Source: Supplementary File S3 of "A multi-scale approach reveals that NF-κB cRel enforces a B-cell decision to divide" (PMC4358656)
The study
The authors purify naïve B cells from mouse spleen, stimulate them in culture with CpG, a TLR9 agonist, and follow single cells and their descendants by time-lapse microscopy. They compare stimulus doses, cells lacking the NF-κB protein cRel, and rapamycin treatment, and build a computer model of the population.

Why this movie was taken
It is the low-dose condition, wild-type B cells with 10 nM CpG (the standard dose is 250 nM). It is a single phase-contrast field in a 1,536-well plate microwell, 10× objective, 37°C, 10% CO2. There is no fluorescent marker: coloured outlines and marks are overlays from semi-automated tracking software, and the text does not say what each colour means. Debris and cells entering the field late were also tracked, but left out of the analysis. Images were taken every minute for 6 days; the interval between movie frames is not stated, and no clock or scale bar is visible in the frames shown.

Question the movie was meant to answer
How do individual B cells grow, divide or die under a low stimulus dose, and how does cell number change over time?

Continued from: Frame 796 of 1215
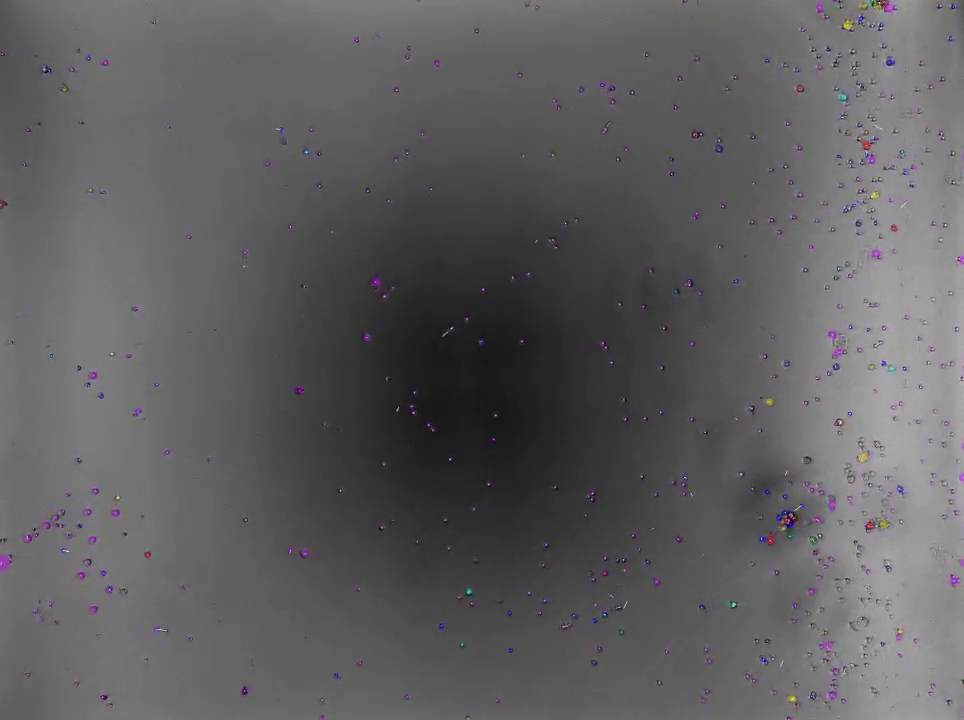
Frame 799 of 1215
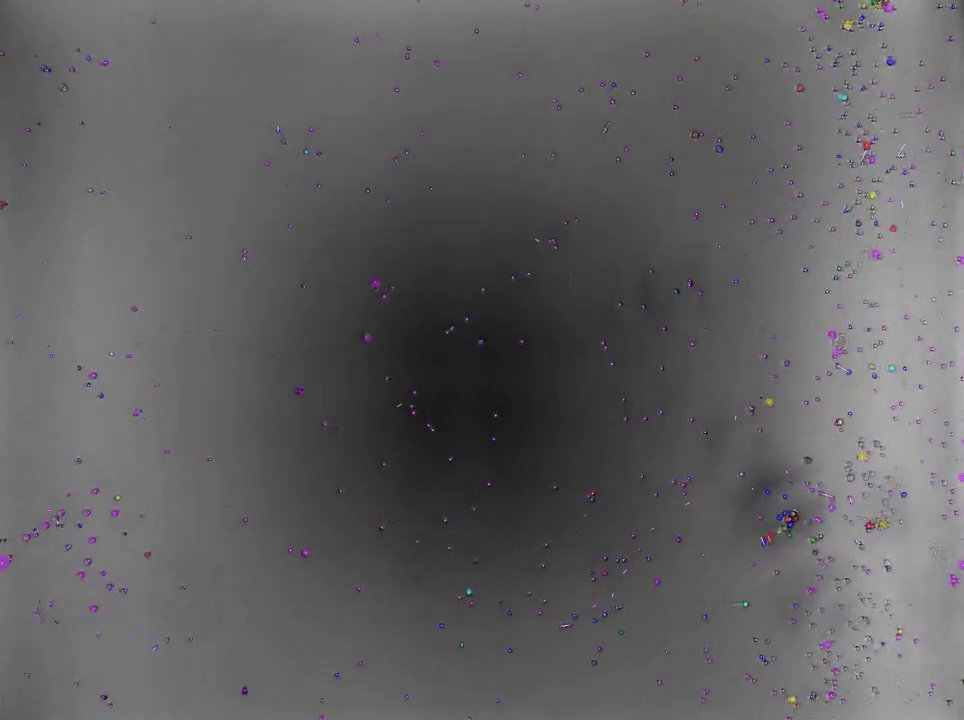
The responding B cells mainly move and rearrange here; I see no convincing growth, division or death. About 20 minutes would have passed if frames are evenly spaced, so this neither confirms nor contradicts the attrition suggested earlier. The remaining large cells near the left edge keep their size and places, so any loss is not a rapid, synchronous collapse.

On the crowded side, cells within the tight clump shift around one another, and one that sat at its outer edge is drawn in or lost among its neighbours. Weak, reversible adhesion plus actin-driven crawling would explain this, though overlap hides individual fates. Below and beside the clump, a single cell moves steadily toward the crowded side while neighbours stay put. A few cells near the crowded strip also advance, mostly toward the same side and downward. Crawling is plausible, but the shared bias again leaves room for transport of loosely attached cells.

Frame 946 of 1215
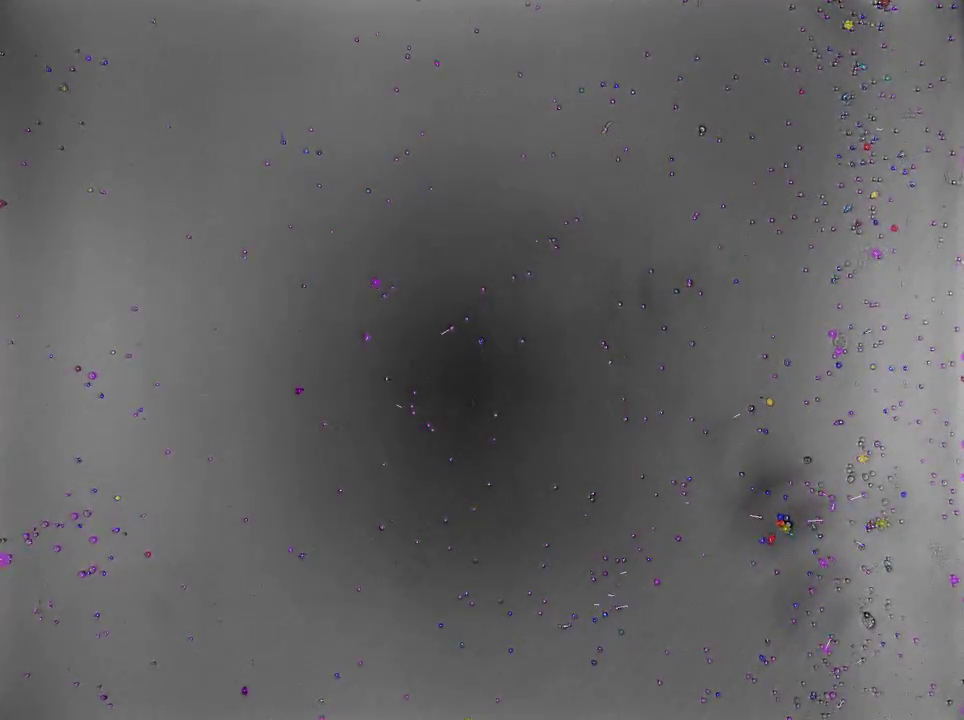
Attrition now outpaces division, strengthening my earlier reading. By about 112 hours, if frames are evenly spaced, enlarged B cells are being lost one by one, and about a quarter fewer large bodies stand apart than at the interval's start. A large cell below the centre holds its size and place for about two-fifths of the interval, then shrinks to a small body within two hours; another, below and left of the centre, keeps its size until late and then dwindles. Several large cells in the crowded strip do likewise. Shrinking in place at different times fits individual apoptosis, probably as Bcl-xL-type protection wanes.

Attrition is incomplete: the left-edge group retains many large cells while rearranging. The lodged clump above and left of the centre persists unchanged, but it drifted in whole and has not visibly grown or divided, so it is not evidence of survival. The crowded-side clump becomes smaller over the interval, from loss, departure or tighter packing. A large irregular body below it becomes more distinct, possibly clustered dying cells. New outlines near the upper crowded strip could mark a late division, but migration or relabelling is equally possible. Most small bodies hold their places, and their viability remains uncertain.

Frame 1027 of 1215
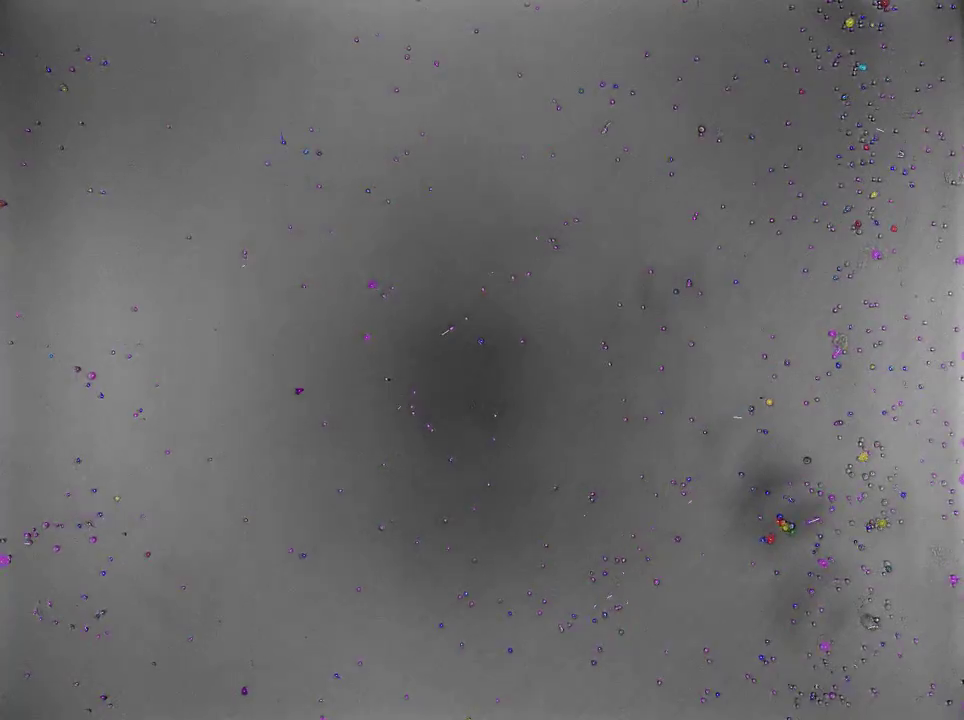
The B-cell response is running down: the remaining enlarged cells dwindle or go still, and I see no convincing new growth or division. By about 122 hours, if frames are evenly spaced, the left-edge group has lost several of its large cells, leaving a few large outlines among small bodies. The loss looks gradual and uneven, which fits cell-by-cell apoptosis as Bcl-xL-type protection and growth signals wane, though some cells may have moved away or lost their outlines.

The crowded-side clump, which earlier shifted and loosened, now keeps nearly the same shape and place for some ten hours. Declining motility or death within it could explain that. The irregular body below it becomes less distinct, as degrading cell remains might.

The lodged clump above and left of the centre hardly moves and looks ragged, so it may consist of dead cells or remnants. Likewise, the many unmoving small bodies need not be living, quiescent cells. Most became smaller during the first day and have barely changed since, and dead lymphocytes can linger without phagocytes to clear them.

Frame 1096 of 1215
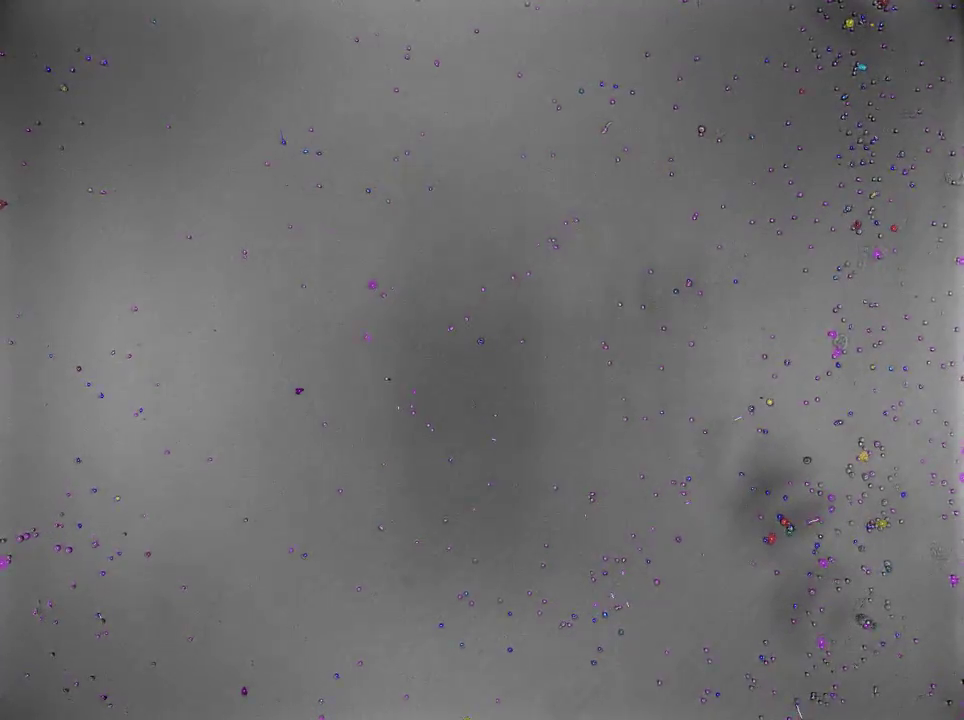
The response keeps winding down: the clones lose bodies and outlines, and I see no convincing growth or division over about eight hours, bringing the movie to roughly 130 hours if frames are evenly spaced. The crowded-side clump, nearly unchanged before, becomes smaller in the first few hours and then holds. Probably its members are dying and breaking up, although departure, tighter packing or lost tracks are possible. A large cell near the left edge, above the main group there, is also gone by the end, by death or departure.

Some activated B cells may still be alive. The left-edge group shifts position and keeps several large outlines near the well's edge, which fits residual crawling, though weakly attached dead cells could be carried too. Elsewhere, most small bodies and the ragged objects above and left of the centre barely move, as dead remnants or inactive cells would. Staggered loss points to cell-to-cell differences in remaining survival protection, not a shared collapse, but phase contrast cannot test this.

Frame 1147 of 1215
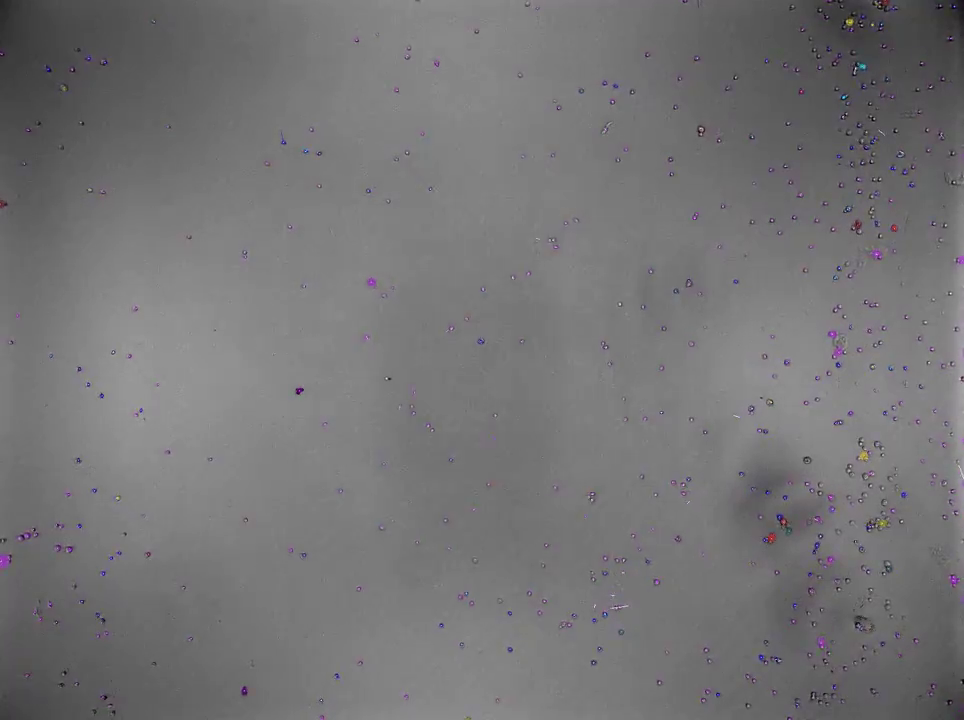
The culture has nearly reached its end state: most remaining bodies stay exactly where they were, with no convincing growth or division. About six hours would have passed if frames are evenly spaced, bringing the movie to roughly 136 hours. The left-edge group, whose shifts earlier suggested crawling, now barely moves and appears to lose one outlined member on its inner side. Waning motility fits falling ATP and actin activity in dying cells, though living but inactive cells would look similar.

Loss continues slowly, one body at a time. In the crowded strip above the clump, a large cell loses its wide outline late while a body remains in place, as expected for death without departure, or simply an ended track. The clump itself hardly changes. Near the centre, the small bodies and ragged objects keep their arrangement, so the final population is probably mostly persistent remnants, perhaps with a few surviving quiescent cells, which phase contrast cannot separate.

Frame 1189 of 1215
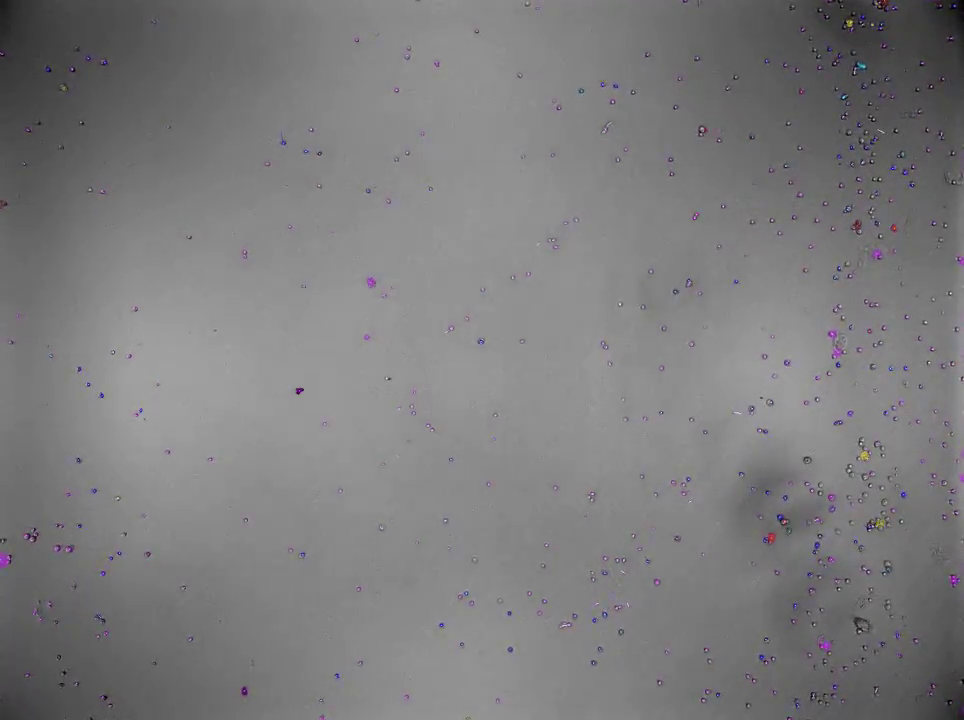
The culture has essentially come to rest. Over about five hours, bringing the movie to roughly 141 hours if frames are evenly spaced, I see no convincing growth, division or new death. Around the centre, the small bodies, their pairs and the ragged object above and left keep the same arrangement throughout. A living activated B cell would usually crawl or reshape over that time, so this fits dead remnants, though quiescent survivors held in place would look the same.

The main exception is the left-edge group, where a few bodies shift slightly inward and draw closer together late. That tempers my view that its motility had ended: one or two cells may still be crawling, although gentle fluid movement could shift loose dead cells. The crowded-side clump hardly changes.

The low CpG dose thus seems to have given a brief, minority response, with clones expanding and then declining, probably as growth and NF-κB-dependent survival signals ran down.

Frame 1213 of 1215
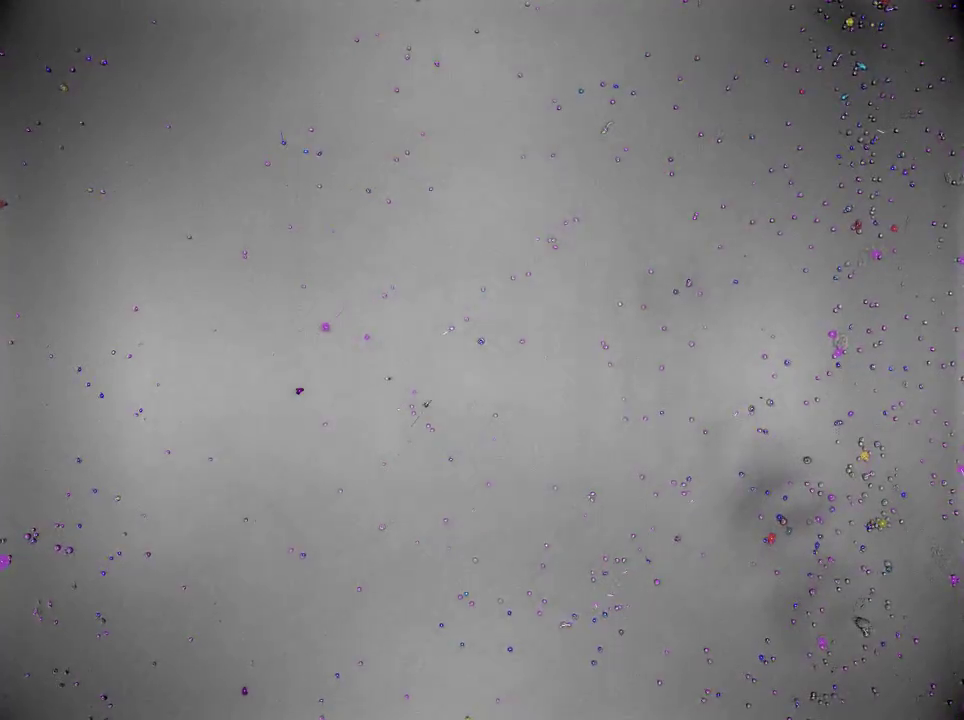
The culture is almost at rest as the six days close, with no convincing growth, division or new death, but two bodies still travel. The large ragged clump above and left of the centre, lodged there since about 41 hours, sets off about two-thirds of the way through the interval and moves toward the left and lower edges. A dark body takes a similar heading across the centre, starting earlier; it probably set off from farther above and toward the crowded side, where an outlined body has disappeared.

The clump first arrived by drifting in intact and has not visibly grown or divided, and its path is near-parallel to that of the dark body. Most simply, both came loose and were carried, so their movement says little about survival, though crawling by living cells inside the clump is not excluded. Both move opposite to the earlier bias, so any flow must have changed.

The left-edge group and crowded-side clump hardly change. Most small bodies hold their places, so few motile cells, if any, seem to outlast the clonal burst, probably because TLR9-driven survival support has lapsed.

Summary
Resting B cells need TLR9 signalling through MyD88 and NF-κB to survive and to gain mass before dividing. Times assume the frames span six days evenly. Here most cells did the opposite of growing: over the first day the typical small body lost about a fifth of its diameter, roughly half its volume, then changed little. This is probably early death of non-responders. By about 28 hours a minority had clearly enlarged. First divisions came at about 34 to 44 hours, and later rounds followed after about 7 to 11 hours, much faster than the first cycle. Clones loosened and spread, and large bodies peaked near 100 at about 70 to 75 hours. Enlarged cells then shrank one by one, many in place, while a few late divisions continued to about 89 hours. After about 122 hours little grew or divided, and most bodies sat still until the end. Fading NF-κB-dependent survival and growth signals probably explain the decline, but nothing here reports them.

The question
The movie answers this partly. At 10 nM CpG, a minority of B cells grow slowly, divide a few times over roughly two days, then mostly stop and dwindle, while most shrink early without growing. Early shrinkage (frame 85), growth (241), first divisions (394), repeated divisions (547) and the peak (by 646) show the split and rise; 796, 946 and 1027 show the loss, to about 30 large bodies by 1096. Total living number stays unknown, because dead bodies persist in place, debris and late entrants are tracked, and outlines are redrawn. Deaths are inferred from shrinkage. A companion movie (File S2, condition not confirmed, possibly the standard dose) starts with similar numbers and shows the same early shrinkage, but peaks at about 175 large bodies and keeps over 110 near the end. That fits a weaker response here, but one well of each cannot establish a dose effect.

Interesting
Growth did not guarantee division. Of two large neighbours near the centre, one divided at about 54 hours while the other shrank undivided at nearly the same time. A few lymphocytes that grow and then die are known from other work (PMC3880260). Perhaps the decision to die can still be taken after growth begins. Confidence is moderate for the event, low for the cause; test with a viability dye and cell-cycle (FUCCI) reporter.

Sisters kept time together. The two daughters of the founder above and left of the centre divided within about an hour of each other although far apart, and the two left-edge daughters did so within about 40 minutes. The four-cell part of the first clone then paused, and those left were small bodies by about 94 hours. Inherited cycle length and division limits are likely. Confidence is moderate for the synchrony, from few clones, and low for shared limits; compare sisters with unrelated, location-matched cells, with Myc and cRel reporters.

Activated cells clumped, dispersed and clumped again on the crowded side, suggesting reversible adhesion and perhaps local support. I am fairly sure of the regrouping, not its cause: flow could contribute, since an inert-looking clump drifted in, lodged for four days and moved again, and the fading central shading hints that the meniscus changed. Block LFA-1/ICAM-1, include inert beads to measure flow, and vary plating density.

